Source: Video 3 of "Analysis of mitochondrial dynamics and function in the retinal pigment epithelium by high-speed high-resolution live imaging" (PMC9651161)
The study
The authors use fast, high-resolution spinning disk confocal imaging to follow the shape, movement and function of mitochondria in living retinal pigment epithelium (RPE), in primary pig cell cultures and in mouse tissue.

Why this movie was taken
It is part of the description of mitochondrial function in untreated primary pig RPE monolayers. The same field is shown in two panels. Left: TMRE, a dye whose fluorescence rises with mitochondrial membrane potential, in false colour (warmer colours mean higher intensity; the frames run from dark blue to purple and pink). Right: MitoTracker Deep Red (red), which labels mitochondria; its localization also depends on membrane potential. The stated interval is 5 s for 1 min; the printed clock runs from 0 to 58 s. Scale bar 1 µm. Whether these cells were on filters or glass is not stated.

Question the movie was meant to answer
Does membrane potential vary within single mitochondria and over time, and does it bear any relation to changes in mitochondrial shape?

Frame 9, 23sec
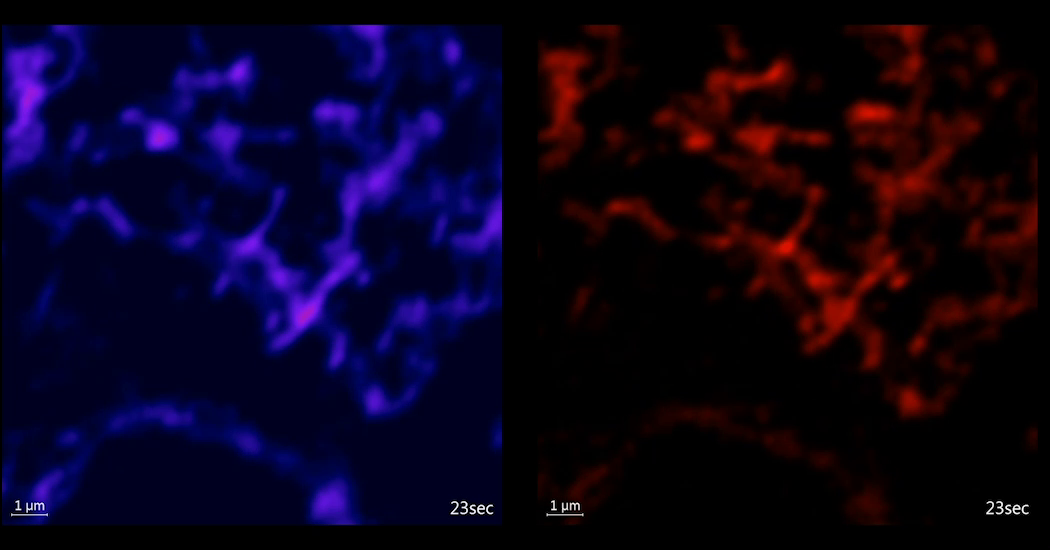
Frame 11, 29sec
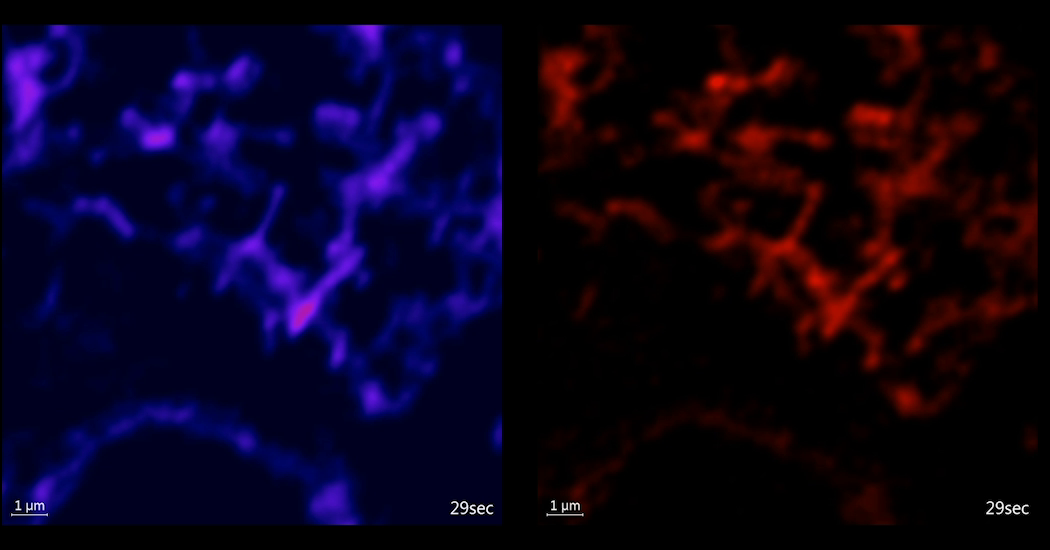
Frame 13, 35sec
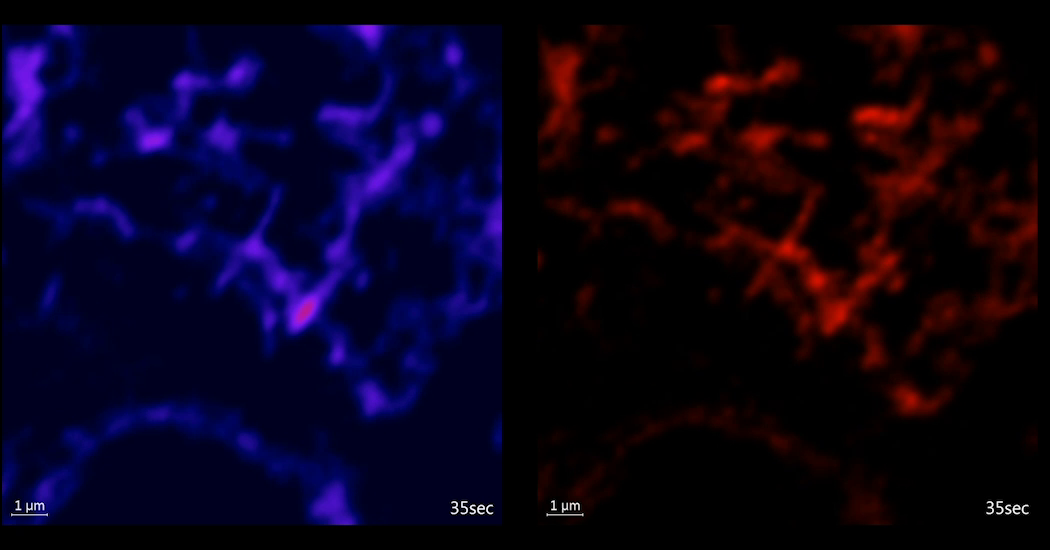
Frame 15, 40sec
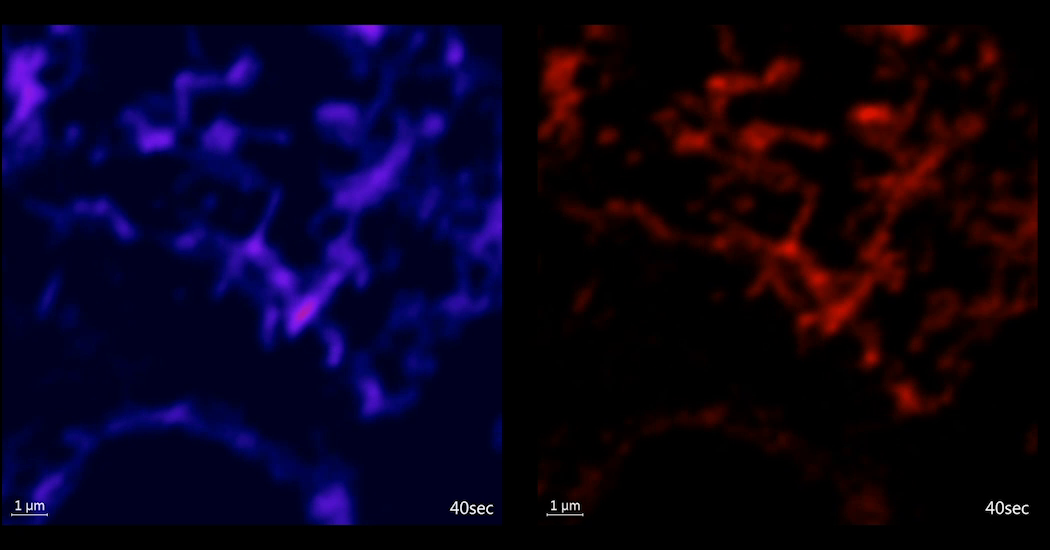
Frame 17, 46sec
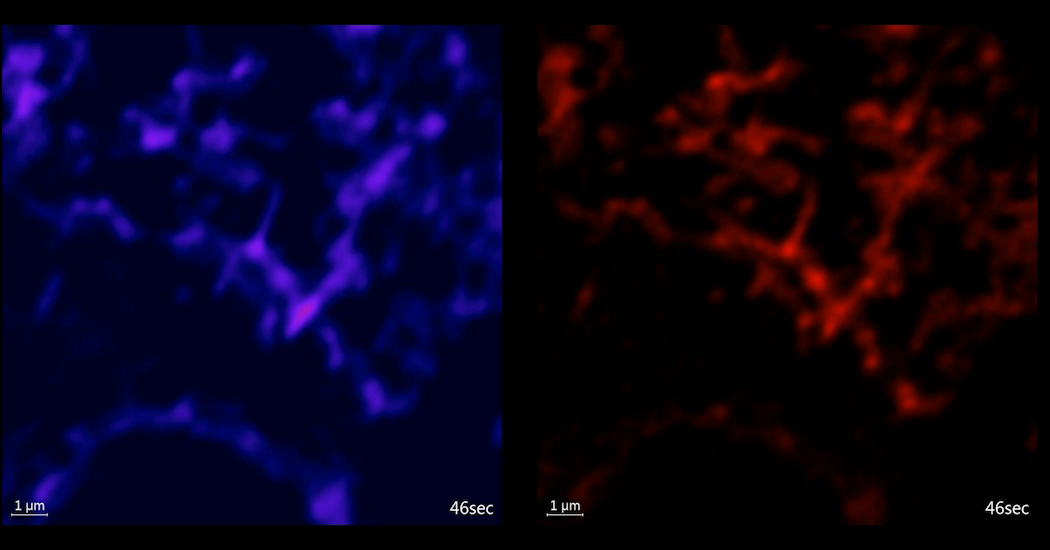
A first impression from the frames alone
A branch loses about half its TMRE and regains most of it without a matching change in MitoTracker. Seen: TMRE falls from 23 to 35 s to less than half, while MitoTracker drops only about a sixth and traces the same tubule. It stays low at 40 and 46 s, and its share relative to MitoTracker has largely recovered by 58 s. Inference: a slow, partial, reversible depolarization confined to one segment, with no clear change of shape. Persistence over several images argues against noise. Together with the round mitochondrion that does not recover, it suggests local voltage loss here can be reversible or lasting.

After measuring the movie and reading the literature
One mitochondrial branch briefly loses its voltage dye
In one untreated pig retinal pigment cell movie, a single mitochondrial branch about 2 micrometres long lost more than half of its voltage-dye signal within about 12 seconds while a second mitochondrial dye still outlined it, and its main part then partly recovered, which looks like an ordinary "flicker" of mitochondrial voltage, although movement in depth is not excluded.

TMRE accumulates in mitochondria according to voltage; MitoTracker Deep Red needs voltage to load but reports it less sensitively here. A stretch that loses TMRE while keeping MitoTracker is a candidate for local depolarization. What would settle it (a z-stack, simultaneous cameras, TMRE calibration, a light-dose control, a second dual-dye movie) is not available.

The observation holds for 1 branch in 1 movie. The tubule right of the V, about 2 µm long, has an end bead, neck and head. With a mask following MitoTracker, TMRE fell 55% between 23 and 35 s and MitoTracker 18%. The field-corrected ratio went from 0.97 to 0.55, was 0.6-0.7 at 40-46 s, and 1.03 at 58 s. Raw TMRE regained only about half of its loss, so recovery is fuller in the ratio than in brightness. Neck and head recovered; the tip did not clearly do so.

Shape did change, contrary to the first reader: the bead largely disappeared and the head became ring-like. The loss was first visible at the tip, in one image at 23 s.

How unusual is it? The branch lies 3.6 SD below the field relation between the dyes. Searching every window, it is the largest dip-and-return cluster, 71 tiles against 15 and 7 for the next two and 2 for the largest rise. With image order shuffled, a cluster that large appears in 1.3% of trials. This is good but not overwhelming for an event picked by eye. An unknown black level can make the dip shallower (minimum .73), and the connected neighbour also fell modestly and stayed at .86, so I claim no sharp boundary.

I read it as a transient partial depolarization, about 65%; cause untested. The main rival, movement in depth with a colour-dependent focus offset (about 22%), is weakened because sharpness is kept and in-plane blur cannot reproduce the loss, but not excluded.

The paper uses this movie for scission at 0-12 s and states that TMRE shows local differences MitoTracker misses; Fig 6D makes a similar point in mouse tissue. This later event is not described in what I read. Reversible flicker with retained MitoTracker Green, even in part of a mitochondrion, is published (PMC6856616), as are minute-long spontaneous transients (PMC3228761) and light-induced flicker (PMC4244163). In the TMRE-only flatmount movie 0 of 64 spots dipped, with a detector that found 37 of 40 injected dips. It is one probable example of a known phenomenon; only the cell type and slow partial course are new.

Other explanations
1. Local z-movement with a focus offset between colours, about 22%. For: MitoTracker falls too and shape changes. Against: field TMRE follows MitoTracker with slope 0.99 and the branch is 3.6 SD below; sharpness is kept, and blurring the 23 s image does not reproduce the loss. In-plane blur is not a full model of confocal defocus, so not excluded.
2. Another, low-TMRE mitochondrion moved into place, about 8%. Against: continuous MitoTracker outline at every time. 5.8 s steps leave room.
3. Noise, bleaching, registration, compression or display clipping, about 5%. Against: field correction, 4 px jitter, black-level test. For: background subtraction can deepen the dip; smaller dips occur elsewhere; shuffle P .013. Single-image TMRE dips also occur (rod near 433,240 at 12 and 35 s).

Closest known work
Nearest, opened: PMC6856616 (passages): HeLa, TMRE with MitoTracker Green; one mitochondrion depolarizes at about 9 s and repolarizes at about 16 s while MTG stays, and some cristae depolarize while neighbours do not. Same: dual dye, reversible, sub-mitochondrial. Differs: provoked by continuous 488 nm light, faster, about 85% loss. Left as new: only the cell type (untreated primary pig RPE) and the slower, partial course, in 1 event.
PMC3228761 (opened, passages): spontaneous transients in single astrocyte mitochondria, mean 71 s, median 61 s, coincident with TMRE depolarization. Same: unstimulated, similar time scale. Differs: cell type, individual mitochondria.
PMC4244163 (opened, passages): illumination-induced local TMRM flickering in mouse myotubes. Differs: one dye, cell type.
PMC3981180 (abstract only): pH flashes spreading between contiguous mitochondria.
PMC8278022 (abstract only): spontaneous transient depolarization widely observed from plants to mammals.
One RPE-specific search gave no flicker paper in RPE.

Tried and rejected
Bleaching, 4 px misregistration, colour-table non-linearity, static-mask motion, duplicated frames and in-plane blur do not reproduce the dip. A first tile null gave both large rises and large falls at dim, moving structures, so persistence and return were added. My earlier "2 of 3,655 tiles" counted only the 29-46 s type of window matched to this event; over all windows there are further dip clusters (15, 7 and 2 tiles). The claim of a sharp stop at the neighbour was dropped. The right arm of the V ("stub", .84-1.08) was rejected as the intended branch because it stays bright.

